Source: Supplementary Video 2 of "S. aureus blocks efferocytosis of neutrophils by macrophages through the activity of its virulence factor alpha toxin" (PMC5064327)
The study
The authors ask whether alpha toxin (AT), a pore-forming toxin secreted by Staphylococcus aureus, affects efferocytosis, the uptake of dying neutrophils by mouse alveolar macrophages, in culture and in infected lungs.

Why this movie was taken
It accompanies the in vitro uptake assay. Macrophages (grey, unlabelled) are shown with a GFP-expressing neutrophil (green) in the presence of active AT; a companion movie uses the non-pore-forming toxoid AT H35L. In the assay, macrophages came from mouse lung lavage, neutrophils came from GFP mouse bone marrow and were treated with staurosporine for 4 h to induce apoptosis, and they were mixed at 20 neutrophils per macrophage for 2 h; it is not stated that the filmed cells were prepared exactly this way. The AT dose is given as 0.1 mg/mL in the movie legend but 0.1 µg/mL, described as sublytic, in the main text. Single panel, green fluorescence over a grey image; 69 frames. Frame interval and total duration are not given. Printed scale bar 10 µm.

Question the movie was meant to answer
How do a macrophage and a neutrophil behave towards each other when AT is present, and is the neutrophil taken up?

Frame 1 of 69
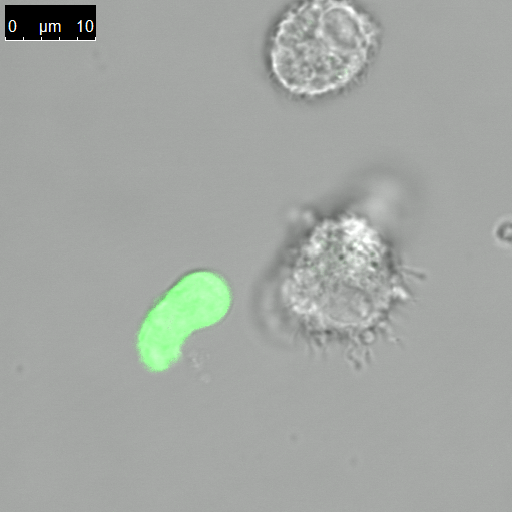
Alveolar macrophages clear dying neutrophils from the airspace before they leak proteases and other damaging contents. In efferocytosis generally, apoptotic cells expose phosphatidylserine, macrophage receptors bind it directly or through bridging proteins, and Rac-driven actin pushes a membrane cup around the corpse, sealing it into a phagosome. Alpha toxin is known to bind ADAM10 and assemble heptameric pores that pass ions and small molecules below about 1–4 kDa (PMC3717774); at sublytic doses this could disturb adhesion, signalling or actin without killing the cell. The movie tests whether contact and engulfment still occur with active toxin present.

At the start, the two cells are separate, with about 4 µm between the neutrophil and the macrophage. The macrophage appears structurally intact, with a visible nucleus, granular cytoplasm and fine protrusions, most distinct on the side away from the neutrophil; a blurred fold facing the neutrophil is probably a ruffle outside the focal plane. A second, rounder macrophage lies nearby. The neutrophil is bright with GFP, so it has not emptied its cytosol, but the signal is saturated and would hide a partial loss. Its elongated, bent body, about 13–14 µm long, looks more like a polarised, possibly crawling cell than a rounded, blebbing apoptotic one, but shape alone cannot establish whether it is dying or exposing phosphatidylserine.

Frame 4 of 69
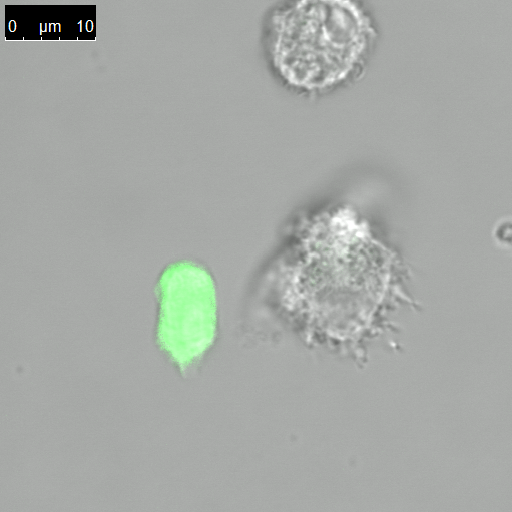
The neutrophil is actively remodelling its shape, which strengthens the earlier suspicion that it is a live or only early-dying cell rather than a passive corpse. Its bent body straightens step by step, its broad end swings away from the macrophage, and by now the opposite end has narrowed to a point. In crawling neutrophils, Rac-driven actin pushes the front while RhoA and myosin II squeeze the rear into a uropod. The point may be such a rear, but the cell has made almost no net progress, so its direction of travel is unproven. Its retained GFP argues against gross membrane rupture, though small toxin pores could go unnoticed because GFP is too large to pass through them.

The macrophage keeps its fine protrusions and the fold facing the neutrophil, with modest shifts in its surface and granules, so it is not inert. Even so, a gap of a few micrometres remains, with no contact or phagocytic cup. Failure to engulf cannot yet be inferred, since binding has not been tested.

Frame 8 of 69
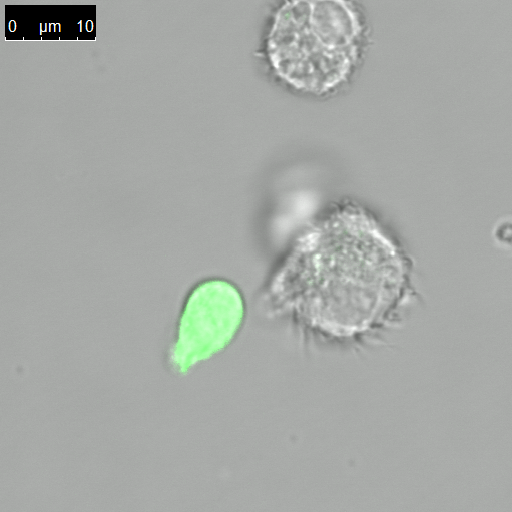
The neutrophil has broken down one polarity and built another, now with its broad end toward the macrophage. It briefly put out a side protrusion on the macrophage-facing flank, rounded up, then stretched into a teardrop with a narrow tail pointing away. This probably reflects actomyosin contraction followed by renewed actin-driven extension. The tail tip lies near the former pointed end, so an adhesion there may be tethering the cell while its body swings round. Such repeated remodelling further favours a cell with working cytoskeleton and energy supply over a late apoptotic corpse. One turn cannot show chemotaxis.

The macrophage is also moving membrane: its out-of-focus ruffle shifts around its edge to the neutrophil's side, while a wedge-shaped fold faces the neutrophil. The gap is narrower, about 2–3 µm, but I see no contact or cup. Faint puncta inside the macrophage precede any visible contact, so they are probably autofluorescence or earlier-ingested material, not uptake of this neutrophil.

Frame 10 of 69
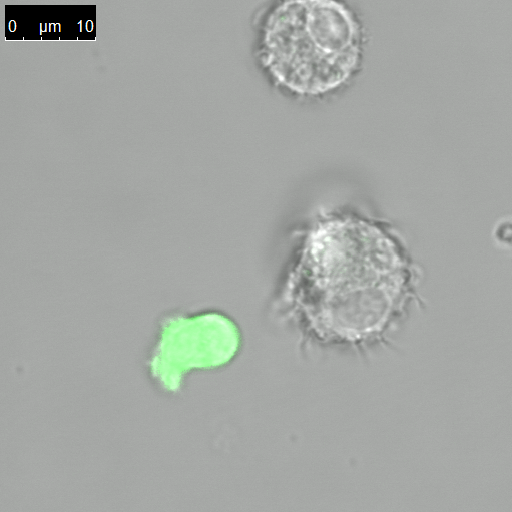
The neutrophil is now pulling away from the macrophage and seems to be building a new front on its far side. It first draws in the narrow tail and becomes shorter and stouter, then pushes irregular lobes and thin wisps out of that same region, while the side facing the macrophage stays smooth and round. Actin-driven pseudopods typically look ragged like this, so I would revise the earlier reading: the "tail" was not a settled rear, and the broad end toward the macrophage was probably not a leading edge. The cell body has shifted roughly 3 µm away, with GFP still retained, so a working cytoskeleton remains the best reading. Blebbing could also produce lobes, but less readily this displacement.

The macrophage has drawn in much of its wedge-shaped fold, and its blurred ruffle has faded, through retraction or movement out of focus. It does not extend after the neutrophil, and the gap widens to about 4–5 µm. With no contact yet, the toxin's effect on engulfment remains untested.

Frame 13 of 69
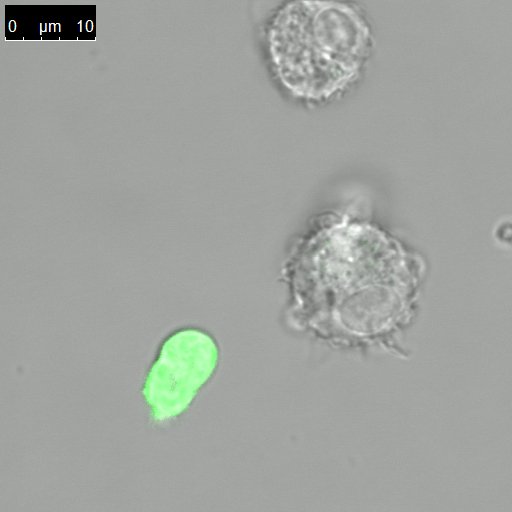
The neutrophil now crawls a short way from the macrophage, which supports the reading that the ragged lobes on its far side were a leading front. Two competing lobes first merge into one broad front, which extends while the smooth, round end lags behind, leaving a waist between them. The front then nearly stalls as the rear is drawn in. This order fits actin-driven extension followed by myosin-driven rear contraction, and a passive corpse would not readily move this way. The body shifts about 3 µm with GFP retained, so this neutrophil is behaving as a viable cell, though early phosphatidylserine exposure cannot be excluded.

The macrophage does not pursue it. Small, rounded, translucent bulges form at its edge, including the side facing the neutrophil, while its fine protrusions become fewer in focus. These may be blebs or curled ruffles; toxin pores can promote blebbing, but this movie alone cannot assign the cause. The gap widens to roughly 8 µm, so separation so far reflects neutrophil motility as well as macrophage inaction, not failed engulfment.

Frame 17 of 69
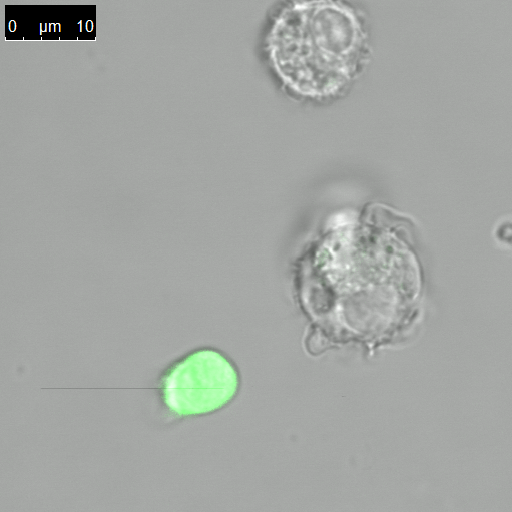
The neutrophil cannot hold onto the front it built, so its crawl away from the macrophage stalls. It shortens, pushes out a ragged wedge and then a side lobe, both away from the macrophage, then draws them in and becomes compact. Competing actin-driven fronts collapsing under myosin contraction, with weak adhesion, would explain this reshaping without sustained travel. GFP is still retained.

The macrophage changes more abruptly. Its fine protrusions largely give way to a smoother edge, then by the end a large, thin-walled fold lifts on its far side and a rounded bulge forms on the side facing the neutrophil. These could be ruffles or blebs from weakened membrane–cortex attachment; the toxin is a possible cause, but the nearby macrophage keeps its bristly edge. A dark, rounded area beside the nucleus becomes clearer, perhaps a vacuole, though focus also shifts. The gap stays near 8 µm, so the facing bulge is not a capture attempt that reaches its target.

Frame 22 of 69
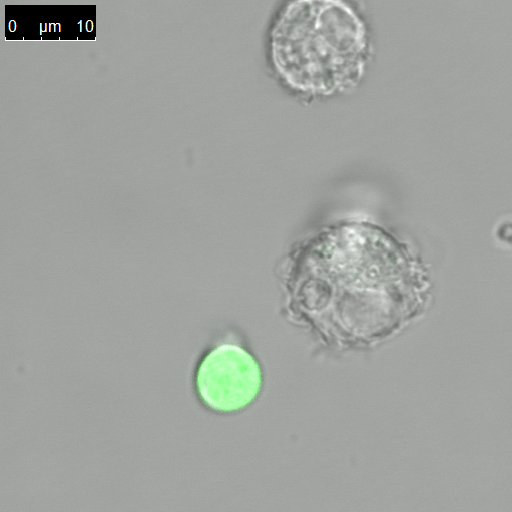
The neutrophil goes through another failed cycle of polarisation. It pushes a ragged front out on the side away from the macrophage, broadens it into a lobe behind a waist, then lets it taper and draws it in. By the end it is a sphere about 7 µm across that has drifted slightly back toward the macrophage. Actin-driven extension without firm grip, then cortical myosin contraction, would explain this. Rounding can also accompany apoptosis, but one sphere with GFP retained does not show death. A faint, blurred projection at its edge may be a new protrusion or a bleb out of focus.

The macrophage loses its large fold and rounded bulge and regrows a frilly edge. This quick reversal favours active ruffling or transient blebbing over progressive membrane injury, so I would weaken the toxin reading. The dark area beside its nucleus is now a sharply bounded compartment with internal material, probably a vacuole or older phagosome; it shows no clear GFP. About 6 µm still separates the cells, with no contact.

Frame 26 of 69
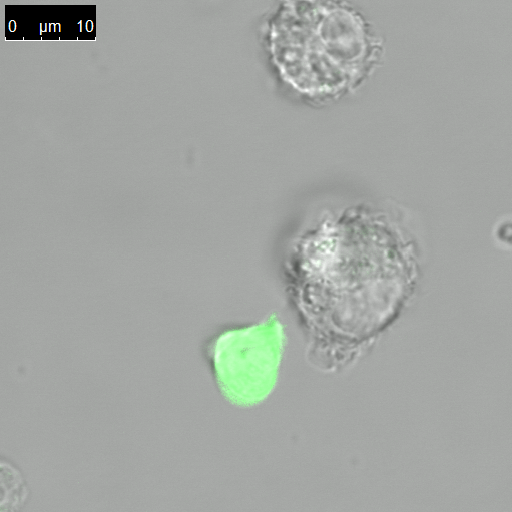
The neutrophil has repolarised and is now advancing toward the macrophage. The faint projection on the sphere was a new front: it fills with GFP as a blunt cap, narrows and turns toward the macrophage, then swells into a ragged lobe ahead of a waist. The round rear is then partly drawn in, leaving a wedge with a fine tip, and the body has moved about 3 µm. This order again fits actin-driven extension followed by myosin contraction, so the rounding was a pause rather than death. One approach after several reversals could be random wandering or a response to a macrophage signal.

The macrophage becomes more ruffled and raises a thin membrane sheet beside the neutrophil, which opens into a loop, then crumples. Its actin machinery therefore probably still works with toxin present. The second macrophage also grows a frillier edge, so this activity need not be a response to the neutrophil. The gap is down to about 2 µm, without clear contact or a cup.

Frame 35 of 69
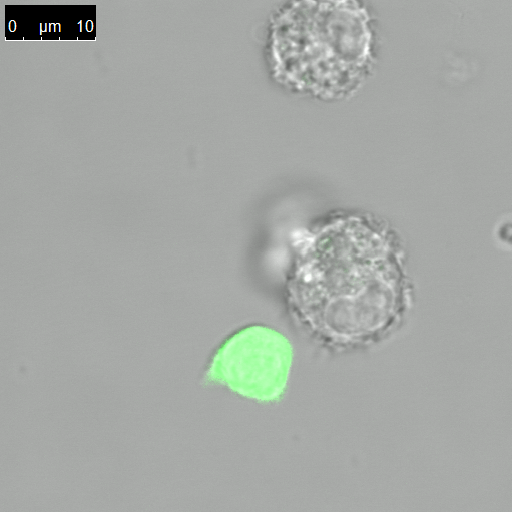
The neutrophil and macrophage come into their closest apposition so far, probably brief contact, but neither holds on. The neutrophil's front does not keep heading for the macrophage: the ragged lobe swings away and around the cell's far side, and the smooth, round rear is brought against the macrophage instead. My reading of a sustained approach was therefore premature; the body makes little net progress. The two edges stay within about 1–1.5 µm for several frames and seem to abut at frames 31–32. As the neutrophil then draws back, a fine strand spans the opening gap at frame 33 and is gone one frame later. A strand that appears on separation suggests a membrane tether or retraction fibre pulled from a weakly adhering site, though a macrophage filopodium is also possible. The neutrophil draws in its lobe to a small point, and a gap of roughly 1–2 µm reopens.

The macrophage withdraws the crumpled sheet beside the neutrophil, while a blurred ruffle enlarges elsewhere on its edge. It builds no cup at the near-contact site. Toxin could impair adhesion or local actin signalling, but a motile, GFP-retaining neutrophil may simply lack enough "eat-me" signal, or display CD47, which restrains phagocytosis in other settings.

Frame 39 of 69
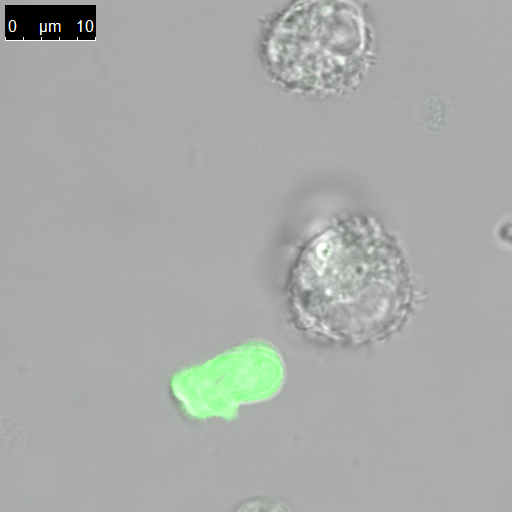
The neutrophil repolarises away from the macrophage and begins to leave, so their near-contact has not become stable binding. The small point I described as a drawn-in lobe turns out to lie where the next front forms: it broadens into a ragged edge, pulls back until the cell is a compact oval, then pushes out again as an angular, two-cornered lobe. The smooth rear trails behind, and the body has shifted about 3 µm. Two bursts of protrusion separated by contraction fit actin-driven extension alternating with myosin-driven shortening. GFP remains retained, so this is still poor evidence for a dying target.

The macrophage makes no cup and does not follow, and the gap reopens to about 3–4 µm. Its large blurred ruffle shrinks, while a ringed compartment sharpens nearby around a faint punctum. Ruffles can close into macropinosomes, but the punctum was already there, so this is more likely an older vesicle coming into focus than captured neutrophil material.

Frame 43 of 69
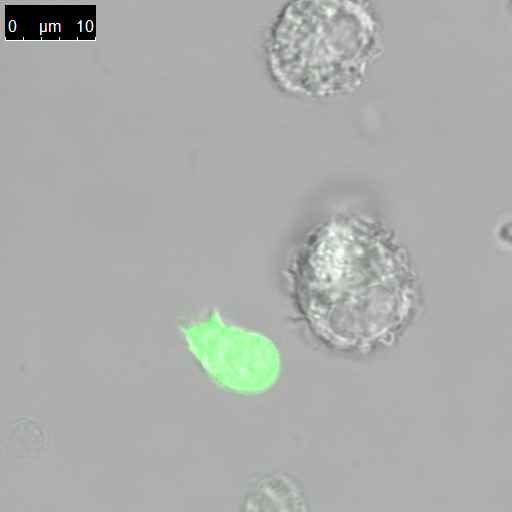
The neutrophil carries its departure a little further, then gives the ground back. Its rear first tapers and pulls away until about 5 µm separates it from the macrophage (frame 40). The angular front is then drawn in, the cell shortens to a smooth oval, and it slips back until the gap is about 3 µm again, where it began. This return occurs while new protrusions form on the opposite side, so it is probably elastic recoil or passive drift rather than crawling. Fine spikes appear first at one far corner of the oval and spread into a fringe. A narrower lobe with two horns and a concave edge follows, pointing in a new direction. The earliest spikes could be retraction fibres left by the collapsing front, but the later outgrowth favours actin-driven protrusion, with the horn tips perhaps anchored. Weak adhesion would explain why renewed polarity gives so little travel. GFP remains retained.

The macrophage briefly becomes more tapered, then rounds again with a frillier edge, including short projections facing the neutrophil. Its surface actin is probably still active, yet these projections do not cross the gap or form a cup. The ringed compartment loses its sharp outline, probably through movement or focus, so I cannot read it as phagosome maturation.

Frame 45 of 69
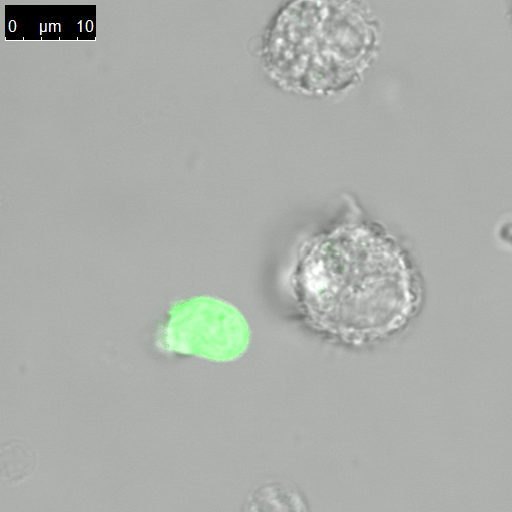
The neutrophil makes real headway away from the macrophage, its body moving about 4 µm. The two-horned front first fills into a broad, blunt edge while advancing little, and the smooth rear is then drawn in as the cell shortens. This order suggests that the horns, or the adhesions beneath them, gripped well enough for myosin contraction to haul the body forward, so my emphasis on weak adhesion now looks too general. Loose cells nearby do not share this path: one drifts partly the opposite way, and another, out of focus, moves toward the macrophage's far side. Simple carriage by flow is therefore a poor explanation. A blurred, GFP-containing lobe on the far side is probably the next front, lifted out of focus. GFP is otherwise retained.

The macrophage does not follow, and the gap widens to about 4–5 µm. Its blurred ruffle resolves into a hooked projection well away from the neutrophil, while a soft, out-of-focus fold bulges on the neutrophil-facing side. Membrane protrusion therefore continues with toxin present, but it is neither aimed at nor holding this moving target.

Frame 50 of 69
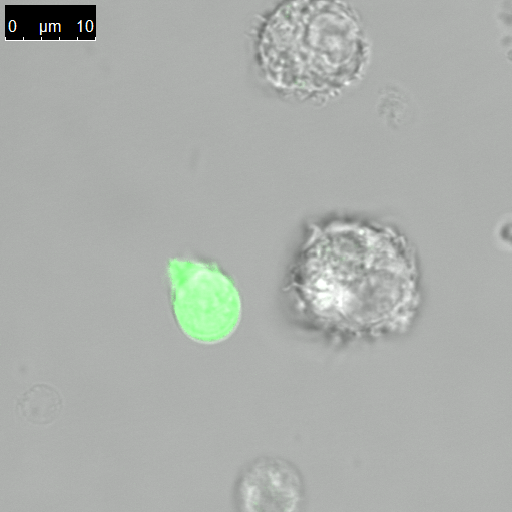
The neutrophil goes through another full cycle of protrusion and contraction, but this one gains it little ground. The blurred lobe I took for the next front gives way to a narrow tongue at the neighbouring corner of the cell. GFP-filled cytoplasm widens it into a broad, ragged front with a waist behind. The waist disappears, and then the front itself is pulled in while the smooth rear hardly advances, probably because myosin contraction overcame weak grip at the front. The cell ends nearly round with a new pointed protrusion, still away from the macrophage. Its roughly 3 µm sideways shift could be partly passive, since one loose cell drifts about 6 µm along the same axis and direction, but another, near the second macrophage, drifts the opposite way, so no common flow explains it. GFP is still retained.

The macrophage withdraws its hooked projection, and the soft fold facing the neutrophil fades, leaving a spikier edge with fine filaments on that side. These do not cross the roughly 5 µm gap, and no cup forms, so its surface remains active without capturing the neutrophil.

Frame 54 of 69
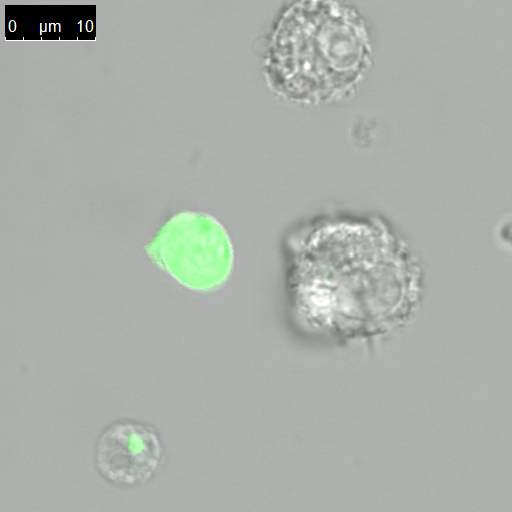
The neutrophil completes a more productive crawling step, moving about 6 µm alongside the macrophage rather than away from it. Its pointed protrusion fills into a ragged cone while the rear hardly moves, then broadens into a two-cornered front. The cell then shortens, and most of the rear's advance comes last. This fits actin-driven extension, a grip that holds, then myosin-driven rear contraction. Nearby loose cells drift in different directions, so flow alone is a less convincing explanation than I suggested last time. The neutrophil ends almost round, with a small ragged point facing away from the macrophage and its GFP retained.

The macrophage loses the fine filaments facing the neutrophil and raises a smoother, blurred fold there, but the gap stays near 6 µm and no cup forms. The second macrophage's edge also becomes less frilly.

A roughly 7 µm cell drifting in carries a compact GFP-channel spot. This could be retained or ingested neutrophil material, or autofluorescence. Its uptake was not seen, so it is not evidence of efferocytosis.

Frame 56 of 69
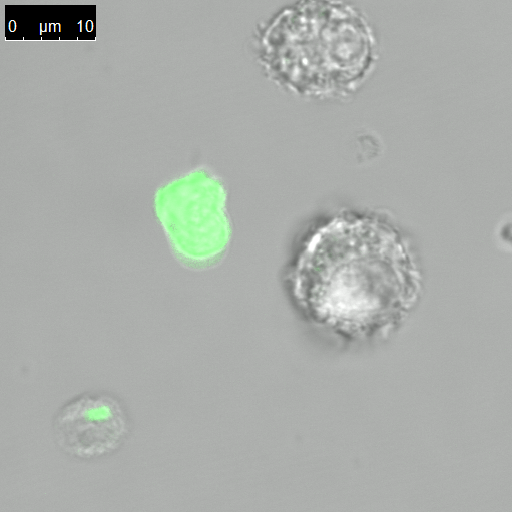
The neutrophil takes another effective crawling step, about 3–4 µm past the macrophage and roughly toward the side where the second macrophage lies. Its small point does not become the new front. A broad, ragged lobe forms at a neighbouring region, which suggests that actin assembly has shifted along the cortex. The lobe first extends behind a waist while the round rear barely moves. The waist then widens and the rear advances, probably through myosin contraction against a front that grips. A dim GFP-containing rim at the rear is probably tapered cytoplasm out of focus, not leakage.

The macrophage withdraws the blurred fold facing the neutrophil and becomes rounder, with only short projections on that side. No cup forms, and a gap of about 6–7 µm remains. The second macrophage's edge grows frillier again.

The small cell drifts about 5 µm, carrying its GFP-channel spot, which reorients but stays compact. That favours a discrete body over cytosolic GFP, but leaves its origin unknown.

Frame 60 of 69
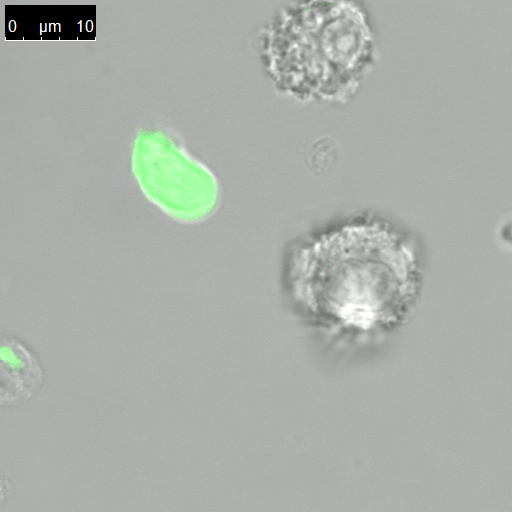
The neutrophil takes another step away from the macrophage, about 5 µm, but only after rebuilding its front. It pulls in the broad front and becomes a teardrop with a blunt point, now facing away from the macrophage. That point widens into a wedge, one corner throws out a narrow, ragged tongue, and GFP-filled cytoplasm then fills it into a broad front as the smooth rear follows. Actin assembly has probably shifted along the cortex again, with myosin contraction bringing up the rear. Two loose bodies drift sideways, so flow may add to the displacement, but it would not readily produce this shape sequence. GFP is still retained.

The macrophage raises a translucent sheet on its neutrophil-facing side, while a blurred, ribbed fringe spreads from its far side, perhaps a ruffle stiffened by actin bundles. Its protrusive machinery thus still works with toxin present, but protrusion on both sides argues against pursuit. The gap reaches about 9 µm, with no cup. The small cell with the GFP-channel spot drifts partly out of view, its origin unresolved.

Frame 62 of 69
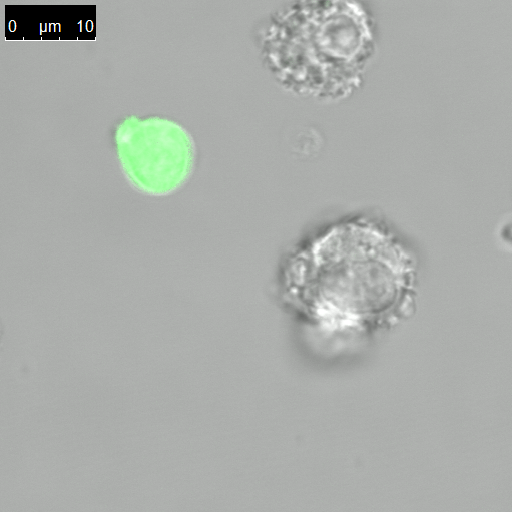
The neutrophil completes another crawling cycle, carrying it about 3–4 µm farther from the macrophage. Its front first broadens with only a small advance while the rear is quickly drawn up, then the waist disappears and the cell rounds. This again suggests myosin contraction against a front that grips. A small GFP-filled knob remains on the side away from the macrophage, either the next pseudopod or a remnant of the old front. A nearby loose body stays nearly still during the main rear advance and drifts the same way only afterwards, so flow alone does not explain the step. GFP is still retained.

The macrophage replaces its translucent sheet with small rounded folds or blebs, while the ribbed fringe on its far side becomes a smoother, blurred bulge. That could be a ruffle folding over or a bleb, and toxin is only one possible cause. It makes no pursuit or cup, and the gap reaches about 13 µm, so the neutrophil is now well out of reach.

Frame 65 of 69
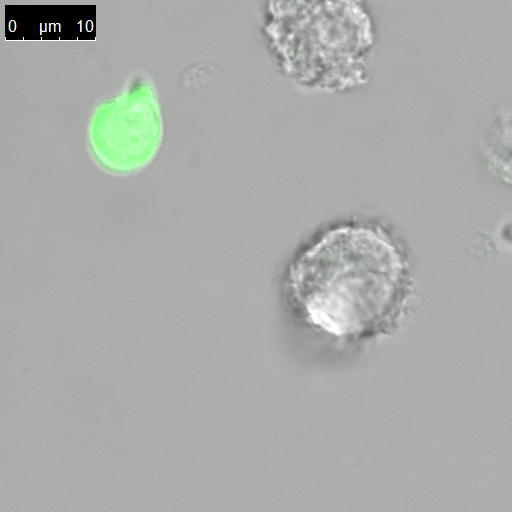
The neutrophil ends its last crawling cycle by becoming nearly spherical, then repolarises. Its small knob is withdrawn, so it was more likely a remnant of the old front than the next pseudopod. A brief point forms away from the macrophage and disappears, and a cone then grows elsewhere, roughly toward the second macrophage's side; actin assembly has probably moved along the cortex. The cone's tip holds little GFP, perhaps because it is a thin lamella or lies out of focus. The body moves about 4 µm, mostly while still round, and a faint loose body drifts the same way, fastest at the same time. Flow past a weakly attached cell therefore probably contributes more here than to earlier steps.

The macrophage loses its rounded folds facing the neutrophil and much of its far-side bulge, becoming rounder but keeping a fine fringe. Its nuclear outline softens, as does the second macrophage's, so focus has probably shifted. It makes no cup and does not follow as the gap widens to about 19 µm.

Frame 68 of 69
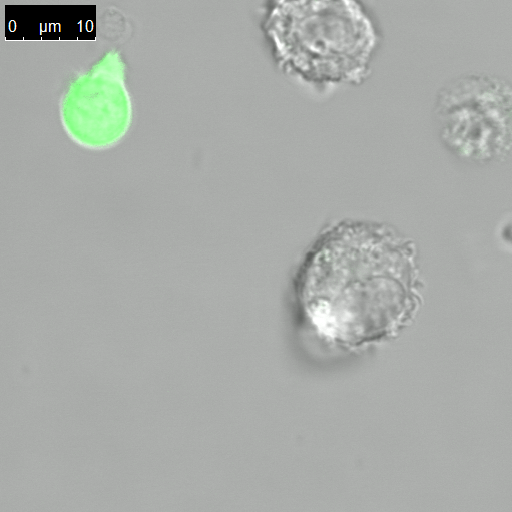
The neutrophil is still cycling between protrusion and contraction, and by now it has not been taken up. Its cone fills into a broad, GFP-containing front, so the dim tip was probably a thin lamella. The cell then contracts to an oval and sends out a new ragged cone. It moves about 4 µm, mostly after the front collapses, while a nearby loose body drifts the same way and faster. Another loose body drifts the opposite way, so local flow may help but cannot be assumed to carry everything. GFP is still retained.

The macrophage lifts small curled folds on its far side but makes no cup, and the gap reaches about 23 µm. Its sharper nuclear outline probably reflects focus; its faint GFP-channel specks resemble those seen before any contact.

The macrophage thus keeps a mobile surface with toxin present but does not capture this neutrophil. Because the target looks viable and motile, the movie alone cannot separate toxin-impaired efferocytosis from a lack of "eat-me" signals; the toxoid comparison is needed.

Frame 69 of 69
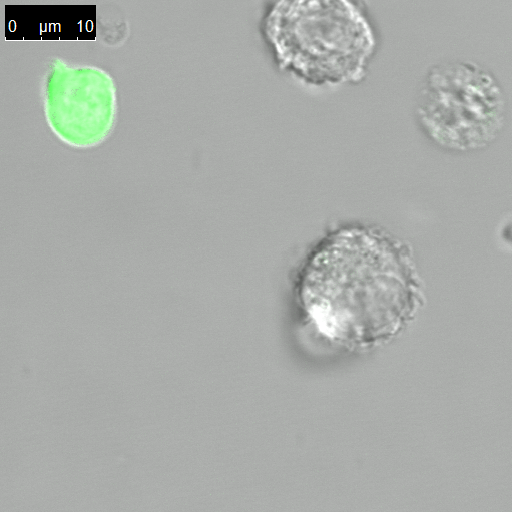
The neutrophil abandons its latest front and probably starts another, so the movie ends with it still motile and not engulfed. The cone is drawn in and the body becomes a compact oval, while a small ragged point stands on a neighbouring shoulder, where faint wisps already fringed the edge. Competing actin-driven protrusions, with one collapsing under myosin contraction, would explain this, although the point could also be a remnant of the old cone. The body shifts about 2 µm. A loose granular cell moves a similar distance the same way, but another small body nearby stays almost still, so drift may contribute. GFP remains retained.

The macrophage flattens its curled far-side folds into a finer fringe, and its softer nuclear outline probably reflects focus. It makes no cup, and the gap is about 25 µm. With only one possible brief contact, this encounter shows non-capture with toxin present, not its cause.

